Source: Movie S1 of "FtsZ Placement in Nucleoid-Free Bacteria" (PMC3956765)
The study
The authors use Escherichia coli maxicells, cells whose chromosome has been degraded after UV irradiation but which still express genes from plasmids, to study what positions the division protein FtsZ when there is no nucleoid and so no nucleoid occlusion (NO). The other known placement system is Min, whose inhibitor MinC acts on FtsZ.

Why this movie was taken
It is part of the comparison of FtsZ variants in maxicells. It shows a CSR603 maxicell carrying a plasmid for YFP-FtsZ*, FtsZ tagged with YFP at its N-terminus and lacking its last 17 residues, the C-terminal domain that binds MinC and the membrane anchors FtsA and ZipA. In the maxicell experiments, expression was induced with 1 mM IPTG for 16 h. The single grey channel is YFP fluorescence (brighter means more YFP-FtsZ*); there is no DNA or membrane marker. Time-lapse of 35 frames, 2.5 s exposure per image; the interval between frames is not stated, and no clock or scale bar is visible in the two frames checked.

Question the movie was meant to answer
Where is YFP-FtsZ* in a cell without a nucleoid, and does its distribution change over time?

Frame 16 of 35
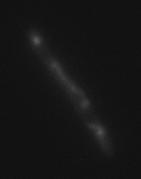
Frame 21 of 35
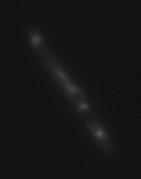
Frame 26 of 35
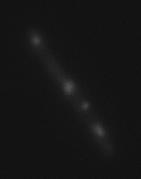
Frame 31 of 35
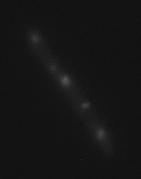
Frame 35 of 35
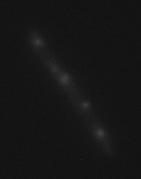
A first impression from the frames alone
The faint fifth focus appears at a site the bundle's end vacated about ten frames earlier. Seen: the knob at the first-pole end of the central bundle sits here in frames 17-20 and then withdraws. The site shows only haze in about frames 22-28. From about frame 29-30 a faint focus appears at nearly the same place and persists to the end. Inference: reappearance at a previously occupied site hints at a lasting preferred spot, such as a left-behind membrane-attached seed that recruits polymer again, rather than a randomly shed fragment. A remnant moving out of and back into focus would look the same. The notes report the focus but not the match in position.

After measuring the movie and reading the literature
Late FtsZ spot forms where bundle end passed
In the one DNA-free E. coli cell filmed, a faint spot of FtsZ lacking its membrane-anchor domain forms late at a place that the end of an FtsZ bundle had passed about ten frames earlier, but a match this close would often arise by chance, so it does not show a remembered site.

What the claim of a lasting site needs cannot be tested here: there is one event, in one cell, in one movie, with no z-stack or photobleaching. The test that could be run, chance match, came out against a strong claim.

The cell is an E. coli maxicell in which YFP-FtsZ*, lacking the domain that binds FtsA and ZipA, turns from a wavy bundle into foci. The late faint focus is real: it is fitted in 7 of 7 frames from 29 to 35 at 9-14 counts with errors near 0.8, and it brightens while control haze fades. In frames 22-27 there is no compact spot. Added 5-count spots were found near the site in 4 of 5 frames; 1-2 counts could not be seen, so a weak seed remains possible.

The knob at the end of the bundle did not sit at this place in frames 17-20, as first described. It was passing through, from -29.5 to -24.5 px in those frames, and reached -18 in frame 21. In frames 18-19 it matches the later focus on both axes, to about 1 px, which counts for the idea. However, a spot placed at random between polar focus and clump would match frames 18-19 in 17% of cases, frames 17-20 in 24% and any knob position in 42%; within the dim shoulder left behind the figures are 29, 42 and 74%. The shoulder is itself centred near -32, not at the focus.

The timing points to the clump. It moves about 8 px towards the site in frames 27-29, as the focus starts. In frames 30-35 the site gains 1.6 points of the cell's total signal and the clump segment loses 1.6. Other segments also shift (far end -1.4, pole +0.6), so this suggests a transfer but does not show one, and a seed that gathers clump polymer would look the same. A whole-field focus change is unlikely because reference widths stay constant; a local depth change is untested.

The paper reports only dynamic unstructured filaments, and none of the figures opened follows YFP-FtsZ* over time. Its Fig. S3 shows native FtsZ at 42% in these maxicells, so some tethering through mixed polymers is conceivable. The nearest paper I opened, PMC5471200, shows untethered plant FtsZ2 as filaments or dots in E. coli. What is left as new is a single coincidence of place.

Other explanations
A dim remnant coming back into focus: single-plane widefield imaging cannot exclude it. Against: widths of the +20 focus (5-6.5 px) and the haze (15.5-16 px) do not change in frames 27-31, so no whole-field refocus; the clump segment loses signal share as the site gains. A local depth change stays untested. About 0.2. || Lasting preferred site or membrane-attached seed: for, match on both axes with frames 18-19, and native FtsZ, which can bind FtsA/ZipA, is still present in YFP-FtsZ* maxicells (42% of the unirradiated level, Fig. S3). Against, chance match 17-42%, knob in transit, no compact residue at -28, the shoulder fit centred at -32. About 0.1. || Random fragment shed whole and carried to the site: weak tongue on the clump side in frame 28, but no separate moving piece. About 0.08. || Noise, compression or bleaching: 7 of 7 frames at 9-14 counts, rising against bleaching. About 0.02.

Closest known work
Nearest opened: PMC5471200 (passages): untethered plant FtsZ2 in E. coli forms long filaments, or short filaments and small dots depending on growth phase and host FtsZ. Same: filament and dot states of FtsZ without its membrane anchor. Different: another protein, and the passages read describe no filament-to-dot time course and no return to a site. PMC3956765 (source, opened): same movie, only 'dynamic filaments'. PMC7078482 (passages): B. subtilis FtsZ foci persist or are removed by Min; continuous persistence, not loss and return. PMC8669495 (abstract only): second ZipA contact on FtsZ outside the C-terminal peptide. PMC9974302 (abstract only): FtsZ condensate/polymer switching. What is left as new: one late focus at a place passed earlier, not shown to exceed chance.

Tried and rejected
Tests the seed claim needs: many vacated sites with a return rate above chance, z-stacks, and photobleaching; none can be run on one movie. Run here: residue test with added spots, chance match and signal budget; the chance test came out against a strong claim. Local 2D fits without a clump term ran to their bounds at the site in several of frames 22-28, and at empty haze gave 2-7 counts also at bounds, so residuals of 2-4 counts are not evidence of a remnant. Fixing the spot at -28 in frames 22-27 fitted worse than or equal to a free spot. Whole-field refocus rejected from constant widths. My first report's chance estimates (50% and 20%) were by eye; a check replaces them with 42% and 24%.

